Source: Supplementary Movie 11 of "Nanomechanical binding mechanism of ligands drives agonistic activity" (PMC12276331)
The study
The authors use single-molecule force measurements and high-speed atomic force microscopy (HS-AFM) to study how the human immune receptor CD40 interacts with agonistic antibodies and with its natural ligand, the trimeric protein CD40L.

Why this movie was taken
It is one of a pair following single CD40L molecules with CD40 assemblies of various sizes. There are no cells: purified human CD40L and the extracellular part of human CD40, both His-tagged, were pre-mixed, placed on nickel-treated mica and scanned in buffer at nanometre scale. There is no fluorescent marker. The image is surface topography in a false-colour gold scale; by the usual convention, brighter means higher (no colour scale is printed). Soluble CD40 sticking to the tip may make molecules look broader than they are. A dashed circle, where present, was drawn by the authors to mark a site of interest. Single panel, 4 frames, printed clock 0.000 to 1.170 s (about 0.39 s apart). Scale bar 10 nm. The frames do not label which object is CD40L.

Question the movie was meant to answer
How does a CD40L molecule behave over time in relation to nearby CD40 assemblies?

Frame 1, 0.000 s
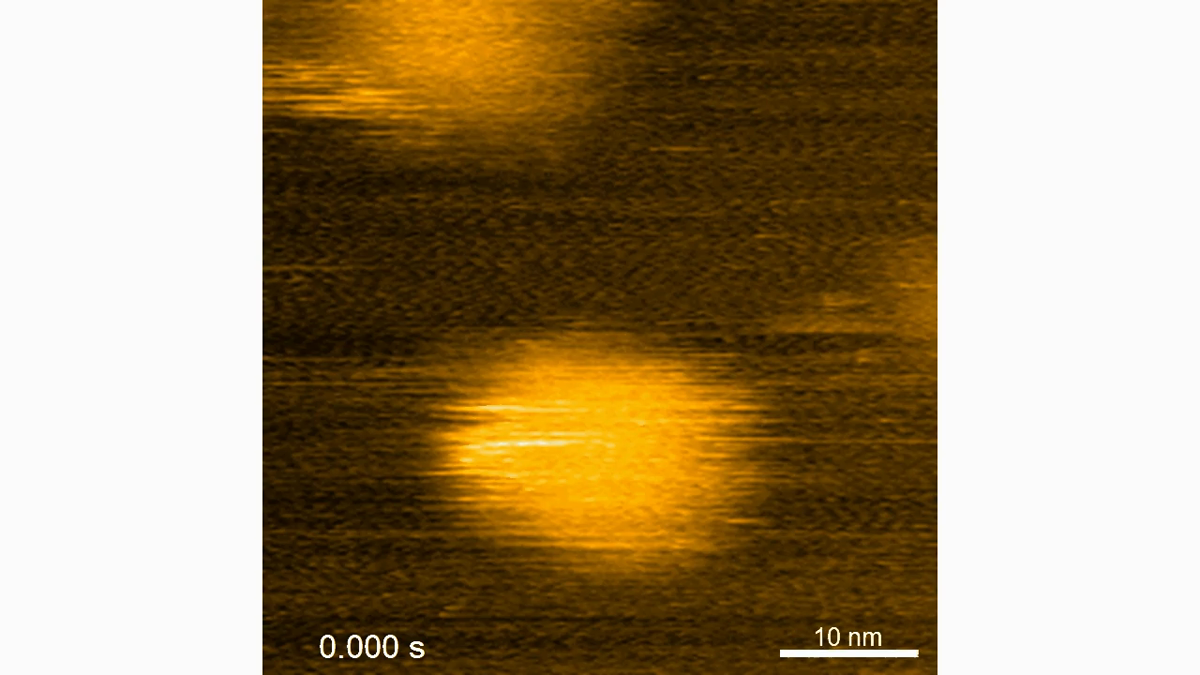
CD40 is a TNF-receptor-family protein on B cells, dendritic cells and macrophages. Its ligand CD40L, found mainly on activated T cells, is a trimer with a receptor-binding groove between each pair of subunits, so one ligand could gather up to three receptors; a crystal structure caught two grooves filled (PMC6683420). In cells, that clustering brings CD40's cytoplasmic tails together to recruit TRAF adaptors and start signalling. Here only the extracellular part of CD40 is present, tethered with CD40L to nickel-treated mica through His tags, so the movie can probe binding, release and movement but not signalling.

At the start, the proteins sit as separate objects on mostly bare mica. The central one, tall and compact, is the best candidate for the CD40L trimer. In the authors' companion film CD40L alone is a single compact mound about 13 nm across at half height, and in their films of CD40 on CD40L's three binding sites a similar tall core carries smaller, lower proteins on its rim. Here the core is broader, about 21 by 15 nm at half height, so tip broadening or CD40 already bound may enlarge it. Another tall protein, cut off by the image edge about 12 nm away, may be a second CD40L. A third at another edge shows only about 0.4 of the central height, as expected for a CD40 assembly, though its peak may lie out of view. Taller streaks along one flank of the central protein suggest a loosely held, mobile part, or brief sticking to the tip. These identities are inferred from shape, since nothing is labelled.

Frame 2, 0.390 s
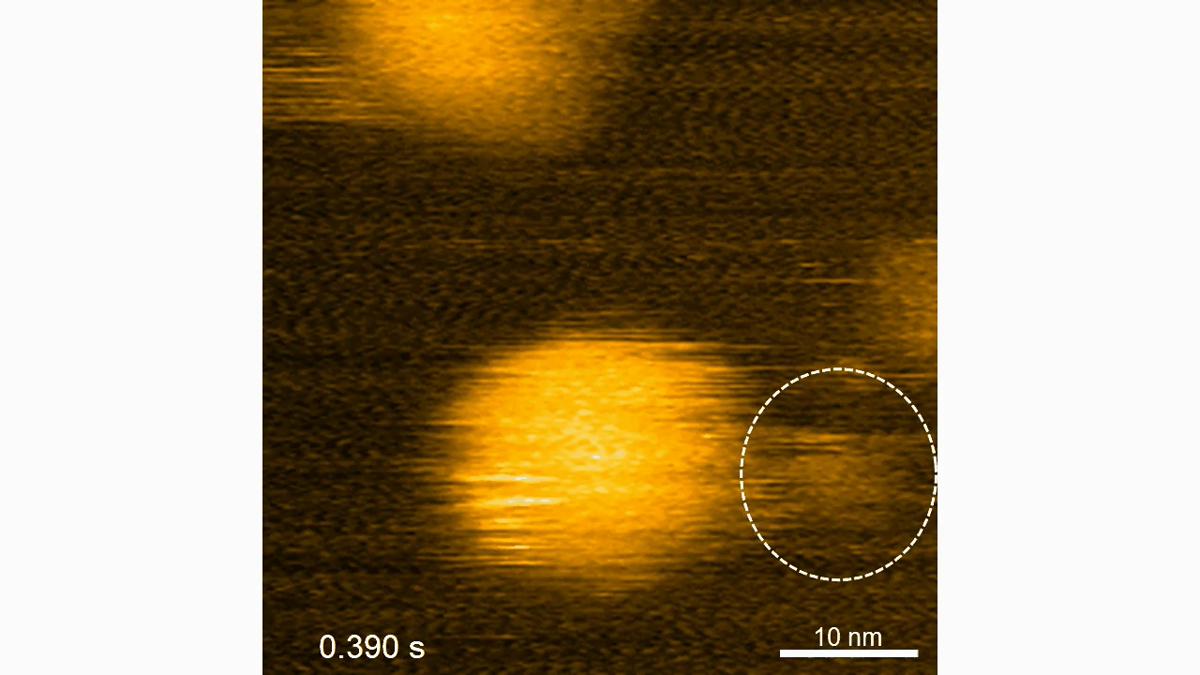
A small protein, probably one CD40 or a small CD40 assembly, has come to rest, loosely, on mica that was almost bare 0.39 s earlier, beside the probable CD40L on the flank nearest the edge-cut third protein. At the site the authors circled, a faint patch roughly 10 nm wide stands only about a third as tall as the central protein, close to the height seen of that low third protein, and its broken scan lines suggest it shifts or detaches while the tip passes. In the companion films the authors use this circle style for an unbound state. Low streaks still bridge the gap to the central protein, so the separation may be only a few nanometres.

It may have come off the central protein, arrived from the third one, or landed from solution. The first is unproven: the central protein's facing edge lies within about 0.5 nm of where it was and its height is unchanged within a few percent, so any loss must be small or masked by rearrangement. The tall streaks on its opposite flank now lie 3–4 nm farther along it, which fits a mobile part, although tip sticking remains possible. The other two proteins stay put, arguing against whole-field drift.

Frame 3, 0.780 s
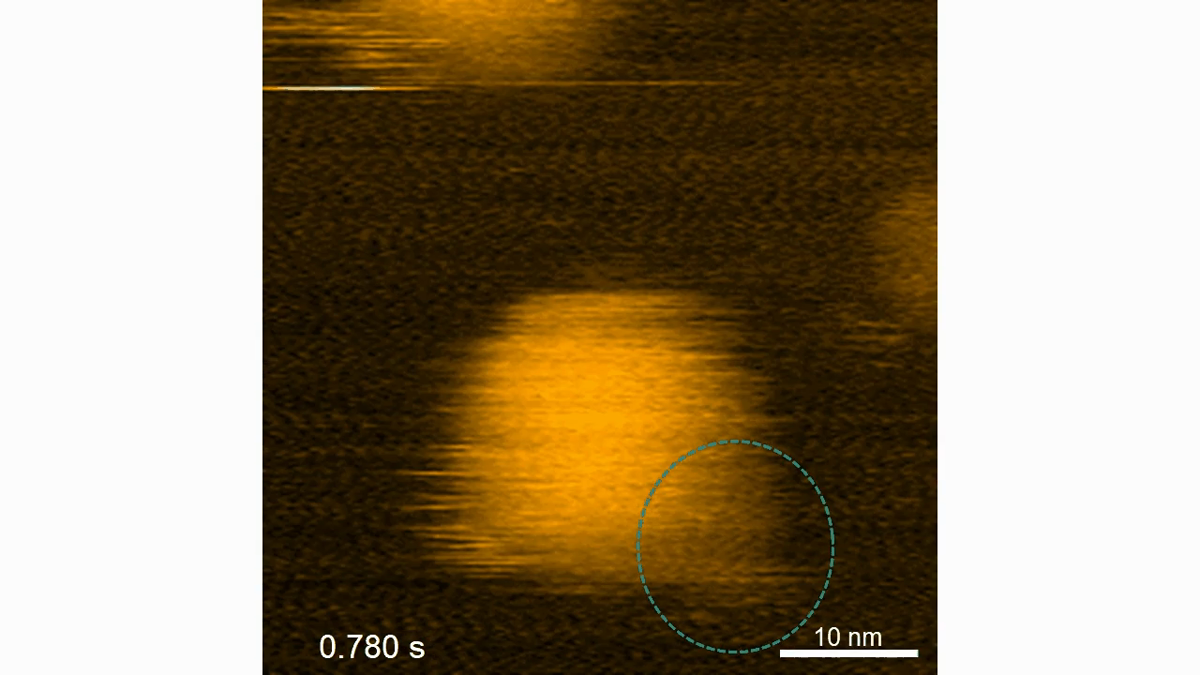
The small protein has left its separate resting place and has probably docked on the CD40L trimer. The mica where it lay is bare again, while a low shoulder about 8–10 nm wide and just over a quarter of the core's height now adjoins the central protein inside the authors' relocated circle, drawn in the style they use elsewhere for a CD40–CD40L bond. If this is the same molecule, it moved roughly 10 nm relative to the core in 0.39 s, along the rim as well as toward it. A loosely tethered CD40 could do this by slipping between nickel contacts, or by detaching and landing again, then engaging a groove between two ligand subunits. Touching alone does not prove specific binding.

The two edge proteins have both shifted about 4 nm the same way, so the field drifted, but drift cannot explain the small protein's different path. The central protein moved less: its far edge shifted about 3 nm while the flank with the shoulder stayed nearly still, so it now looks about 2 nm longer. Added protein there would do this, but drift during the scan can also stretch a molecule, and another molecule could have arrived. The central protein only seems to have lost its peak: one tall spike beside the edge-cut neighbour has probably compressed the height scale, since the mica noise shrinks too and the core is no lower relative to it.

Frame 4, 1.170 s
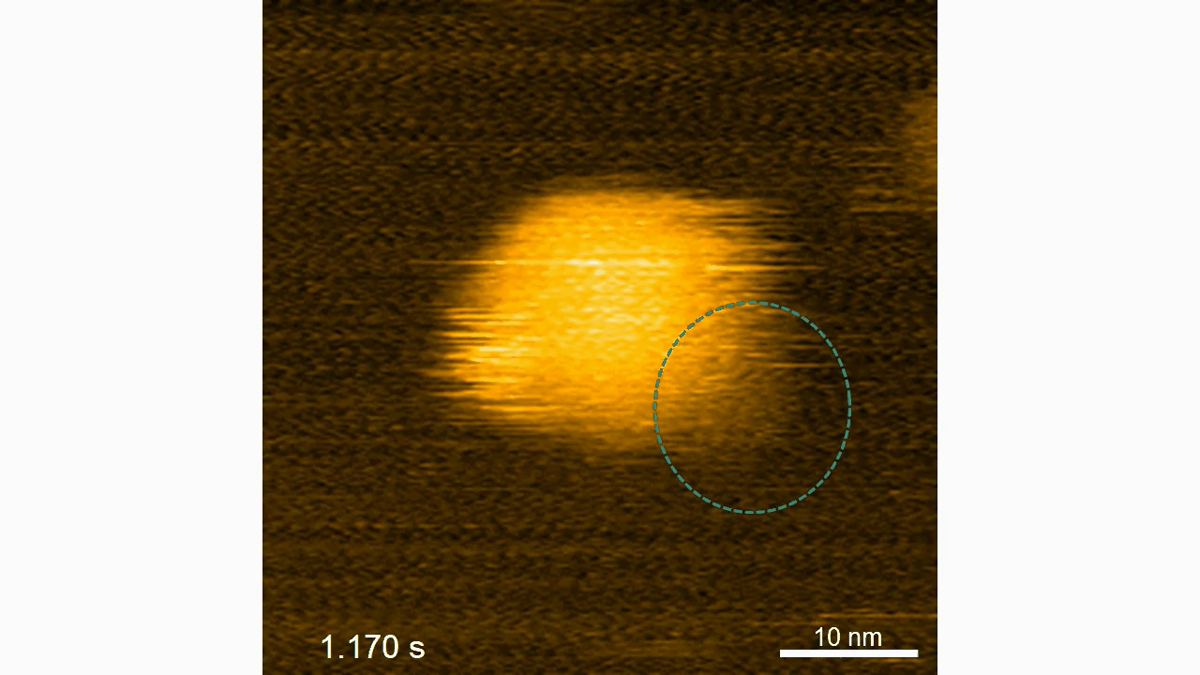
The small protein has probably stayed with the central CD40L: a low shoulder remains on the same flank, inside the same style of circle, so contact appears to persist across two frames, roughly 0.4 s. The core and the protein at the edge have both moved about 7–9 nm in the same direction, and the shoulder has kept its place on the core. The motion is therefore mostly whole-field drift, which also explains why the other tall protein is out of view.

The core is as tall relative to the mica noise as it was before contact, and it is no longer elongated. Some of the earlier lengthening may therefore have been drift stretch, but the shoulder has outlasted it. The shoulder is weaker, now reaching only 1–2 nm beyond the outline this flank had before contact, with about half its former extra area. The bound protein may be settling against the ligand, flexing or starting to loosen, and at this size tip effects could mimic part of it. The opposite flank is still streaky, so mobile material or tip sticking remains possible.

If the small protein is CD40, the sequence suggests a free receptor being captured by CD40L and held for at least two scans. Its identity, starting point and specific binding remain unproven.

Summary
CD40L is a trimer whose grooves between subunits can each hold one CD40, so a single ligand could gather up to three receptors. In cells, this clustering starts signalling. Here, only the extracellular part of CD40 lies with CD40L on nickel-treated mica, so the movie can show contact and movement but not signalling.

At 0.000 s, a tall, compact central protein, most likely the CD40L trimer, lies between two proteins cut off by the image edge. At 0.390 s, a small protein about a third as tall, probably CD40, lies beside it on mica that was almost bare before, with broken scan lines that suggest loose attachment. By 0.780 s that site is empty and a low shoulder adjoins the central protein, so the small protein has probably moved about 10 nm and docked. At 1.170 s, a weaker shoulder remains at nearly the same place on the core, although the field has drifted about 7–9 nm. Contact therefore probably lasts across two frames, roughly 0.4 s. The core's apparent loss of height at 0.780 s is probably a display effect of one tall spike.

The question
The movie answers this partly. CD40L, if it is the central protein, stays as one compact body while a low CD40 assembly sits free beside it at 0.390 s, touches it at 0.780 s and appears to remain at 1.170 s. The authors' circles agree: in the companion films the first style marks an unbound state and the second a CD40–CD40L bond. The shoulder keeps its position on the core despite drift, which favours attachment over chance overlap.

The identities rest on shape and on the companion films, not on a label. The movie does not show where the small protein came from or whether it engages CD40L's groove. One event cannot show a preference for larger assemblies, and the movie ends before any release. The paired film shows the reverse order, a circled protein first marked as bound and then as free, so the contact seems to be reversible.

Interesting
First, a faint streaky patch beside the edge-cut third protein at 0.000 s lies about 12 nm from where the small protein appears at 0.390 s. That low third protein may be a larger CD40 assembly that shed a receptor, which CD40L then captured. Confidence is low, because streaks remain near it later. Faster, wider scans could track the path.

Second, the core's flank away from the shoulder stays streaky in every frame. It may hold a flexible or weakly bound CD40 at another of the ligand's grooves. Confidence is low to moderate, because tip sticking looks similar and CD40L imaged alone also has some streaked edges. Reversing the scan direction and lowering the force would help separate these.

Third, the shoulder stays lower than the core and shrinks by 1.170 s. The receptor may dock at the ligand's side, then settle or loosen. Confidence is low, because the change is only a few nanometres and drift distorts shapes. Longer recordings with CD40 marked by a bulky tag, compared with a binding-deficient CD40L, would test identity, specificity and dwell time.

